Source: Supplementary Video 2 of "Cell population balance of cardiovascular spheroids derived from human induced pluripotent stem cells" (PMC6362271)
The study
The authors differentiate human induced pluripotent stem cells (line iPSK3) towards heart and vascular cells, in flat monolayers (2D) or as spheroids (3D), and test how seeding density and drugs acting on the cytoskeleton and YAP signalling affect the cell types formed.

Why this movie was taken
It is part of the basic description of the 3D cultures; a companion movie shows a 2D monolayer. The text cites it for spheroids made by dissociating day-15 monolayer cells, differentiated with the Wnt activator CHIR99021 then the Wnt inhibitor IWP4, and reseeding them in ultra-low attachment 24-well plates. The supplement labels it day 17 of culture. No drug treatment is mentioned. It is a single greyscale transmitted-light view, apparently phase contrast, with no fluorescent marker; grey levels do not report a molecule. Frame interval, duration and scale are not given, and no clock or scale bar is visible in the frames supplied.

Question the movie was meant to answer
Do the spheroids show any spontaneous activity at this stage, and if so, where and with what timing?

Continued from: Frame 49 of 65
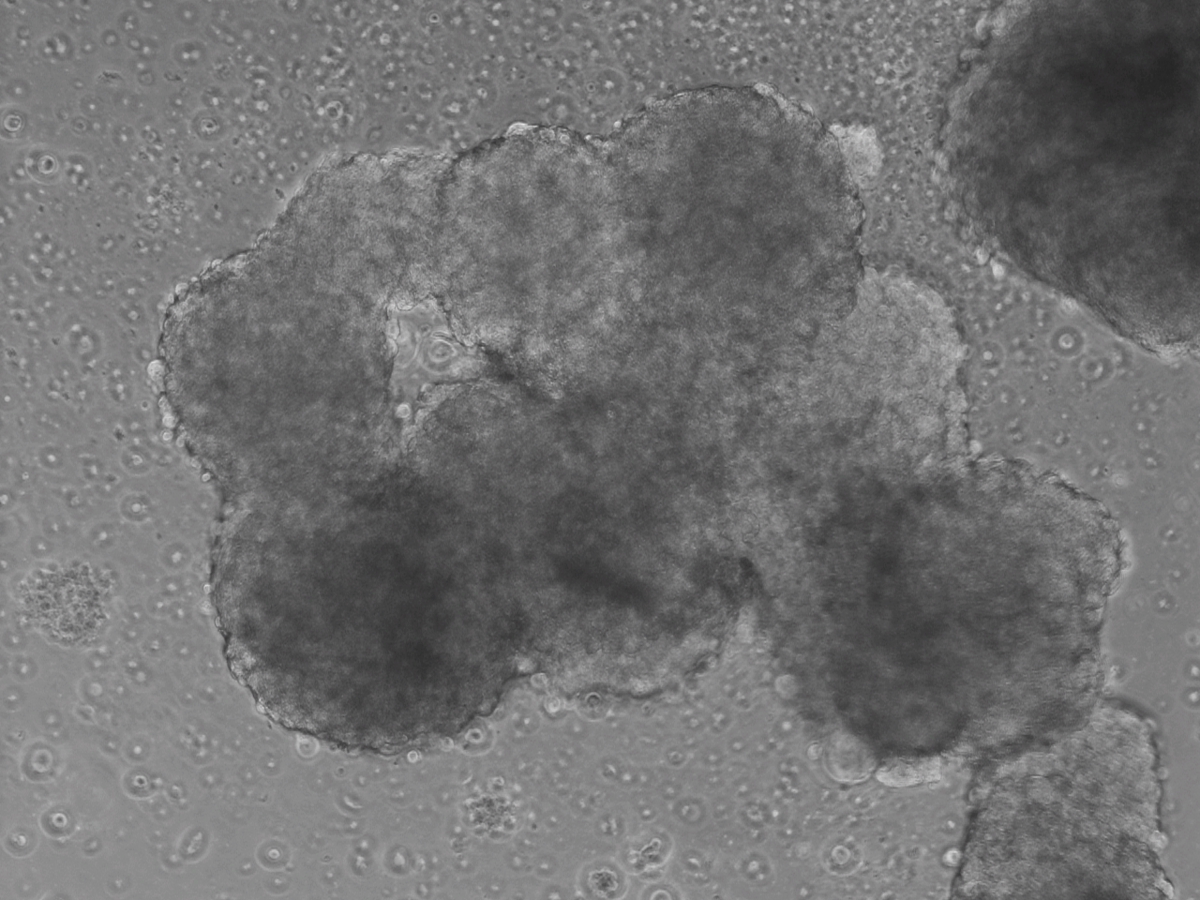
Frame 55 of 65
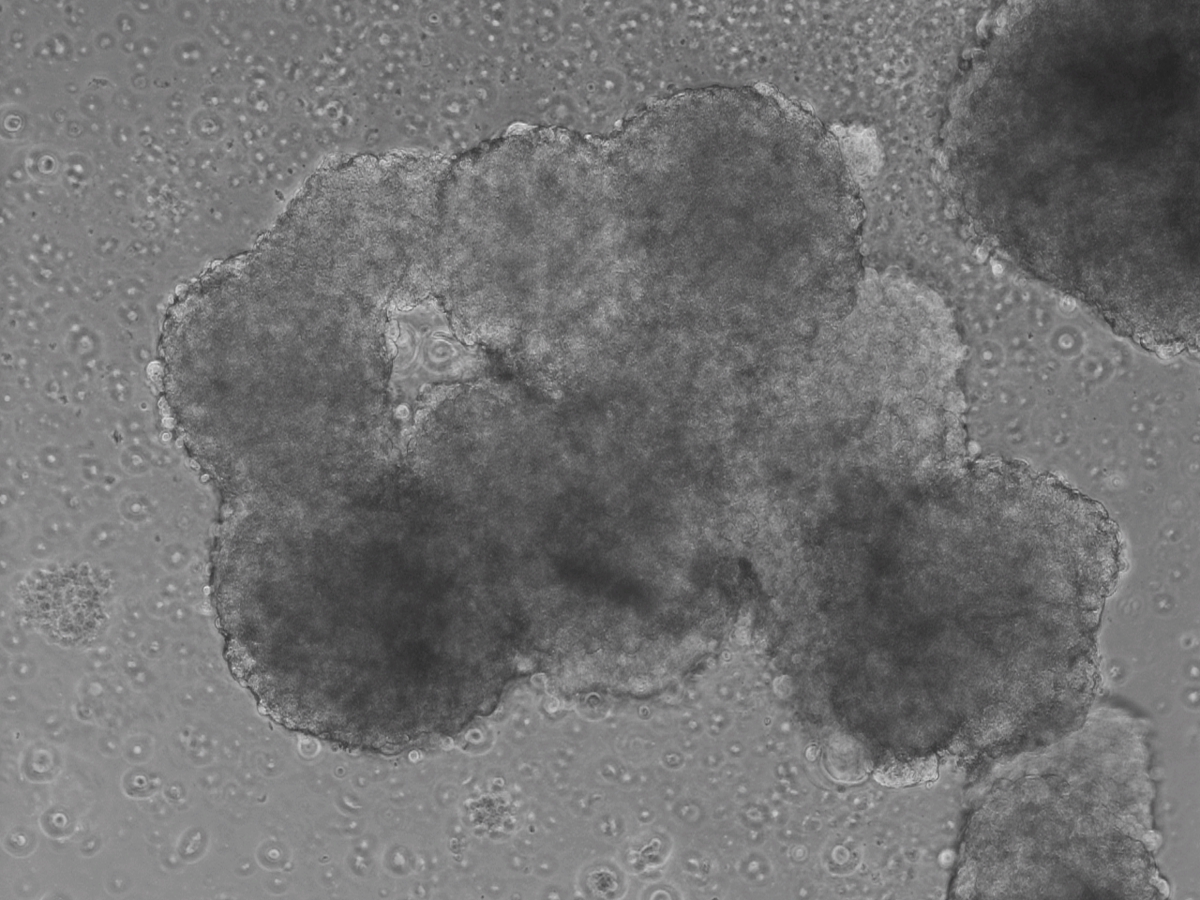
The main cluster finishes relaxing from its fifth twitch and then rests. The lower right lobe's streaked texture sharpens by frame 50, and its border and pale marginal cells then hold position through frame 55, so calcium removal and elastic recoil are probably complete. No sixth twitch has begun, as expected if the next onset falls near frame 57.

The abutting lobe moves alone for a fifth time. In frame 55 its upper border and texture smear and its sides shift sideways, while the larger lobe touching it stays crisp. With its partner at rest, contraction of its own cardiomyocytes is the likeliest cause. Its solo moves have begun near frames 7, 19, 31, 43 and 55, every twelve frames, so its lead over the cluster's next beat has shrunk from about six frames to three. A lobe that triggered the cluster should keep a fixed lead. This one is probably a slower pacemaker that touches the cluster without capturing it or being captured.

The separate neighbour's border, smeared in frame 49, recoils in frame 50 and is sharp again by frame 52.

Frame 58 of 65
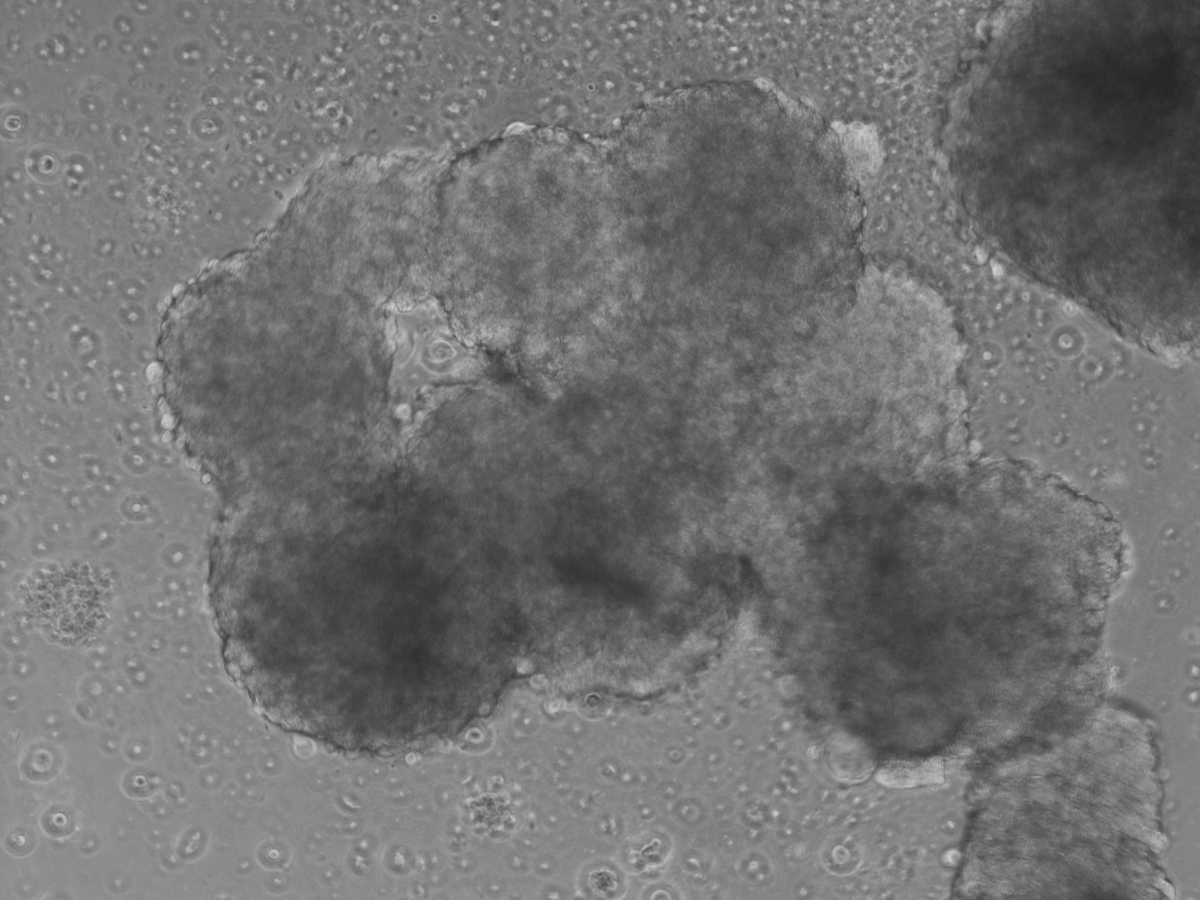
The main cluster starts its sixth twitch a frame later than I expected. Its borders stay sharp through frame 57. In frame 58 the upper crown edges outward and the lower right lobe shifts outward with its pale marginal cells, their texture smeared while debris stays crisp. Six onsets from frame 2 to 58 average about 11.2 frames apart, so one late step could be a slightly longer true period sampled in whole frames rather than faltering pacemaking. The shoulder beside the upper lobe streaks in this frame but has not yet moved outward, so it still trails the crown.

The abutting lobe reaches the far point of its solo swing in frame 56, starts back in frame 57, and is then swept outward with its larger partner in frame 58. It still rides the shared beat, having just made one of its own.

The separate neighbour's border and texture also smear in frame 58, another twitch, nine frames after its last. It lagged the cluster by three frames then and by almost none now. This changing offset again favours an independent, faster pacemaker over coupling to the cluster.

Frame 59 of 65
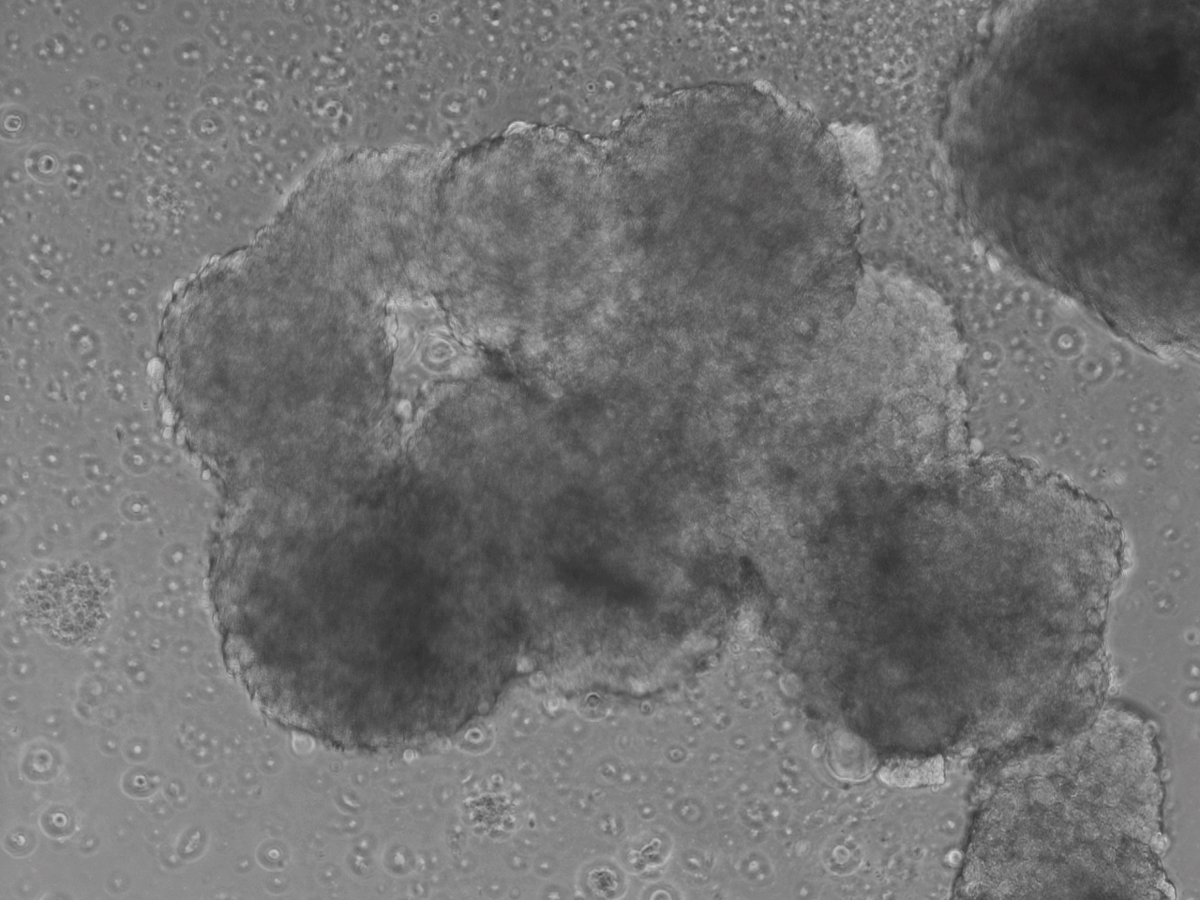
The sixth twitch has reached its slow phase in the lower right lobe while the left side of the cluster is still moving. Texture in the lower right and abutting lobes, smeared in frame 58, is sharper again, and the abutting lobe sits slightly farther outward, so shortening there is probably near its peak. The lower left lobe makes its main move now: its outer rim streaks toward the shoulder, its underside slides away from the right-hand lobe, and the cells at the foot of the cleft shift with it, while the inner notch beside the right lobe barely moves. This lobe is therefore being tilted rather than carried whole; its own cardiomyocytes could be shortening, or neighbours could be pulling it. The shoulder also remains streaked, so its movement outlasts that of the crown, as in earlier beats.

The separate neighbour's cluster-facing border is now plainly smeared beside crisp debris, which confirms the twitch suspected in frame 58. The neighbour and cluster began almost together, much as at frame 24, but unlike the three-frame lag of the previous beat. That supports separate pacemaking.

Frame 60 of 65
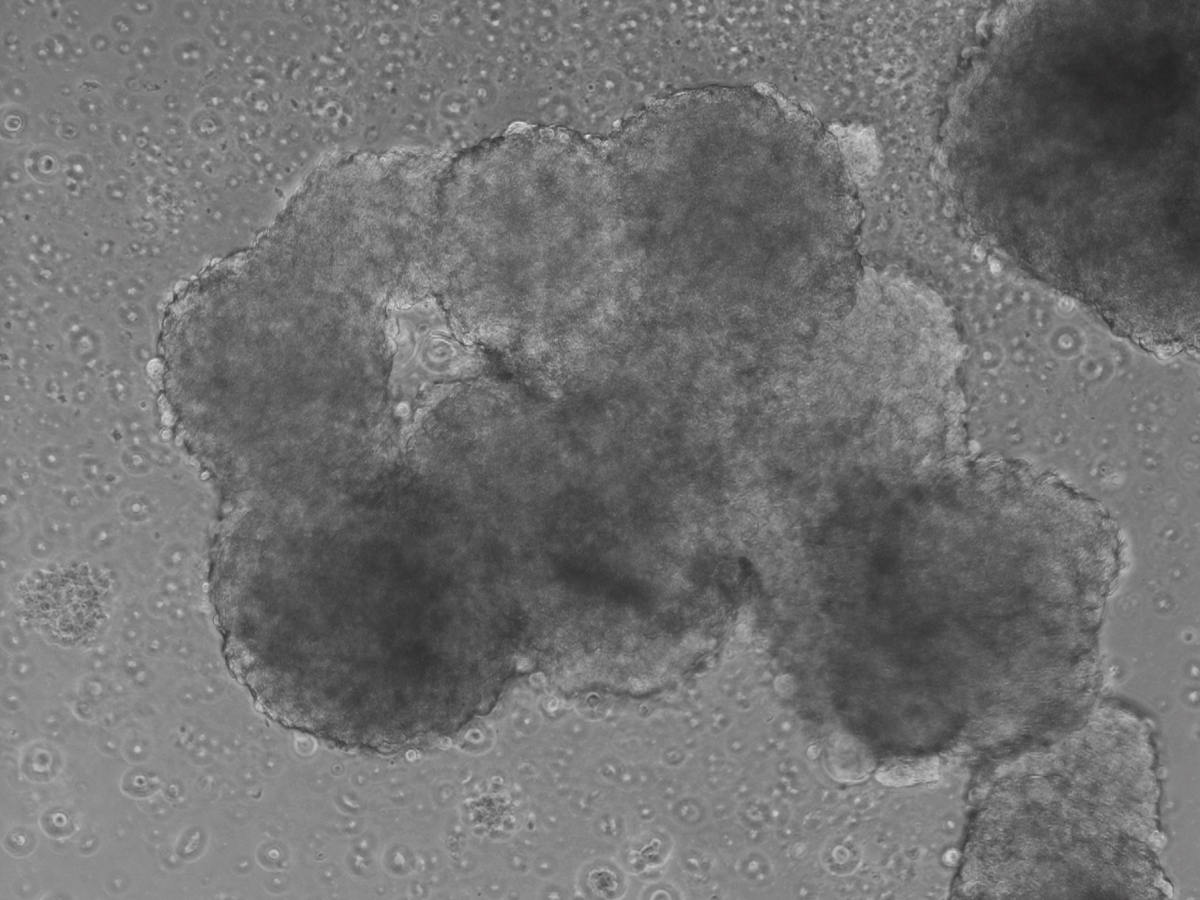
The main cluster is now relaxing from its sixth twitch. The lower right lobe, near its outward limit in frame 59, draws back toward the cluster with its pale marginal cells and the abutting lobe, and its texture streaks along that path. The upper crown sinks slightly. Cells on the lower left lobe's underside edge toward the right lobe, so the two sides converge as in the fourth twitch. The shoulder and left rim draw back in the same step and end somewhat closer to rest than the right side, so the right again finishes last. The recoil begins about two frames after onset, much as in earlier beats, so the slightly late start does not reflect a changed contraction.

The separate neighbour's smeared border is crisper again and nearer the cluster. Its cells have probably mostly relaxed already, so this tissue seems to complete most of its twitch within about two frames, on a schedule of its own.

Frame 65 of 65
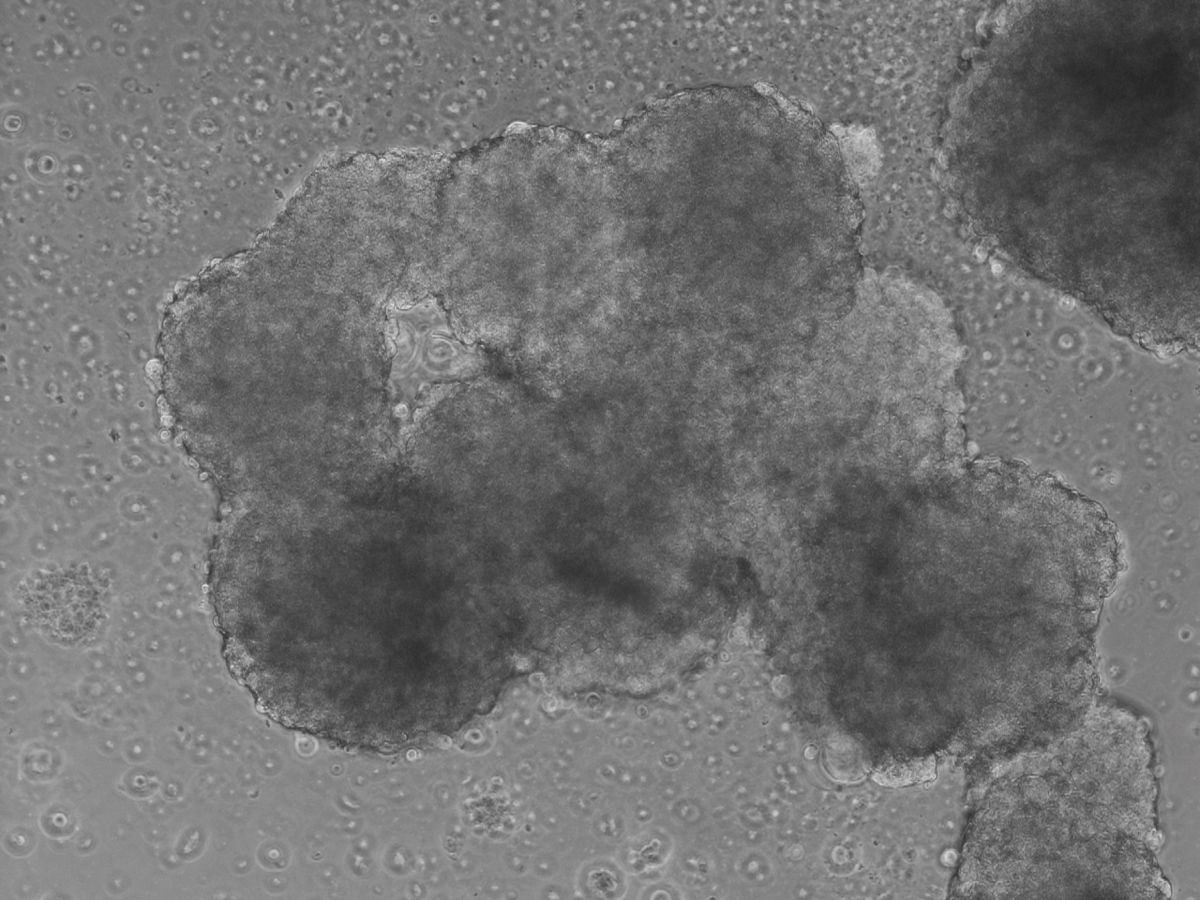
The main cluster finishes relaxing from its sixth twitch and then rests. The lower right lobe covers most of its remaining return by frame 61, when its pale marginal cells settle nearer the cluster and its streaked texture sharpens; its border then holds, with only slow creep, through frame 65. Relaxation therefore occupies a small part of the cycle, probably because calcium removal and elastic recoil are fast compared with the drift back to threshold. No seventh twitch starts, as expected at roughly 11 frames per beat, and neither the separate neighbour nor the abutting lobe shows a new one.

Taken together, these spheroids beat spontaneously on three schedules: about 11 frames in the joined lobes, eight to nine in the separate neighbour, and about twelve in the abutting lobe's solo moves. Separate pacemakers explain this best. It supports functional cardiomyocytes in the cluster and the neighbour, and probably in the abutting lobe, but not their proportion or exact location, and it shows that contact between lobes does not by itself ensure a shared rhythm. Without a frame interval, the beating rate in beats per minute cannot be stated.

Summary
These spheroids contain working cardiomyocytes that contract without applied stimulation. In other iPSC cultures, pacemaking cells drift to threshold, calcium enters and is released from stores, sarcomeres shorten, and calcium removal lets stretched tissue recoil; that chain probably operates here, though only motion is visible. Three rhythms run side by side. The joined lobes twitched six times, starting near frames 2, 13, 24, 35, 46 and 58, about 11.2 frames apart. In each beat the upper crown moved outward first, the lower right lobe and the left-hand lobes reached their limit about a frame later, and the right side usually recoiled last. The separate, denser neighbour twitched seven times, starting at frames 8, 16, 24, 32, 41, 49 and 58, about 8.4 frames apart. The lobe abutting the lower right lobe rode each shared beat outward but also swung the other way alone five times, farthest at frames 8, 20, 32, 44 and 56, twelve frames apart. Debris stayed nearly still. No lasting growth or further fusion was evident: between beats, the cluster at frame 65 looked much as it did at frame 16.

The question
Mostly yes: the movie clearly shows spontaneous, repeated beating, but answers "where" and "with what timing" only partly. For the joined lobes, frames 13, 24, 35, 46 and 58 show onsets; 16, 27, 38, 49 and 60 show return strokes; 5–12 and 50–55 show rest. All the outer lobes move by similar amounts, left side included, while the middle of the cluster moves least; pulled tissue cannot be separated from shortening tissue. The neighbour beats on its own, best seen at frames 8, 16, 33, 42 and 59. Each rhythm is regular in frames; without a frame interval, no rate follows. No pacemaker site is resolved.

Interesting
First, the neighbour beats about four times for every three cluster beats, so it is at times late, level or early. It twitches at frames 8, 32 and 41 while the cluster is still. I am confident that it has its own, faster pacemaker. The near 4:3 ratio could be chance; longer recordings would tell.

Second, the abutting lobe touches the cluster but does not share its rhythm: its lead over the next shared beat shrank from about five frames to two, and tissue just across the junction stays still when it swings. The junction probably conducts poorly or not at all. Cardiomyocyte spheroids can fuse into one electrical unit within seven hours, whereas an intervening block of fibroblasts delays or blocks conduction (PMC5929561), so a young contact or non-muscle cells there are both possible. The timing is sure, the cause is not, and tissue out of view could be pulling it. Voltage mapping, connexin 43 staining or later filming would help. Mechanical contact alone can synchronise compressed spheroids (PMC8313529), yet here it did not.

Third, within a beat the upper crown settled before the lower right lobe. This could mean staggered activation, slower calcium removal or a heavier mechanical load. The order is fairly sure, the cause is not. Calcium imaging with and without blebbistatin, which blocks contraction, would separate electrical from mechanical delay.

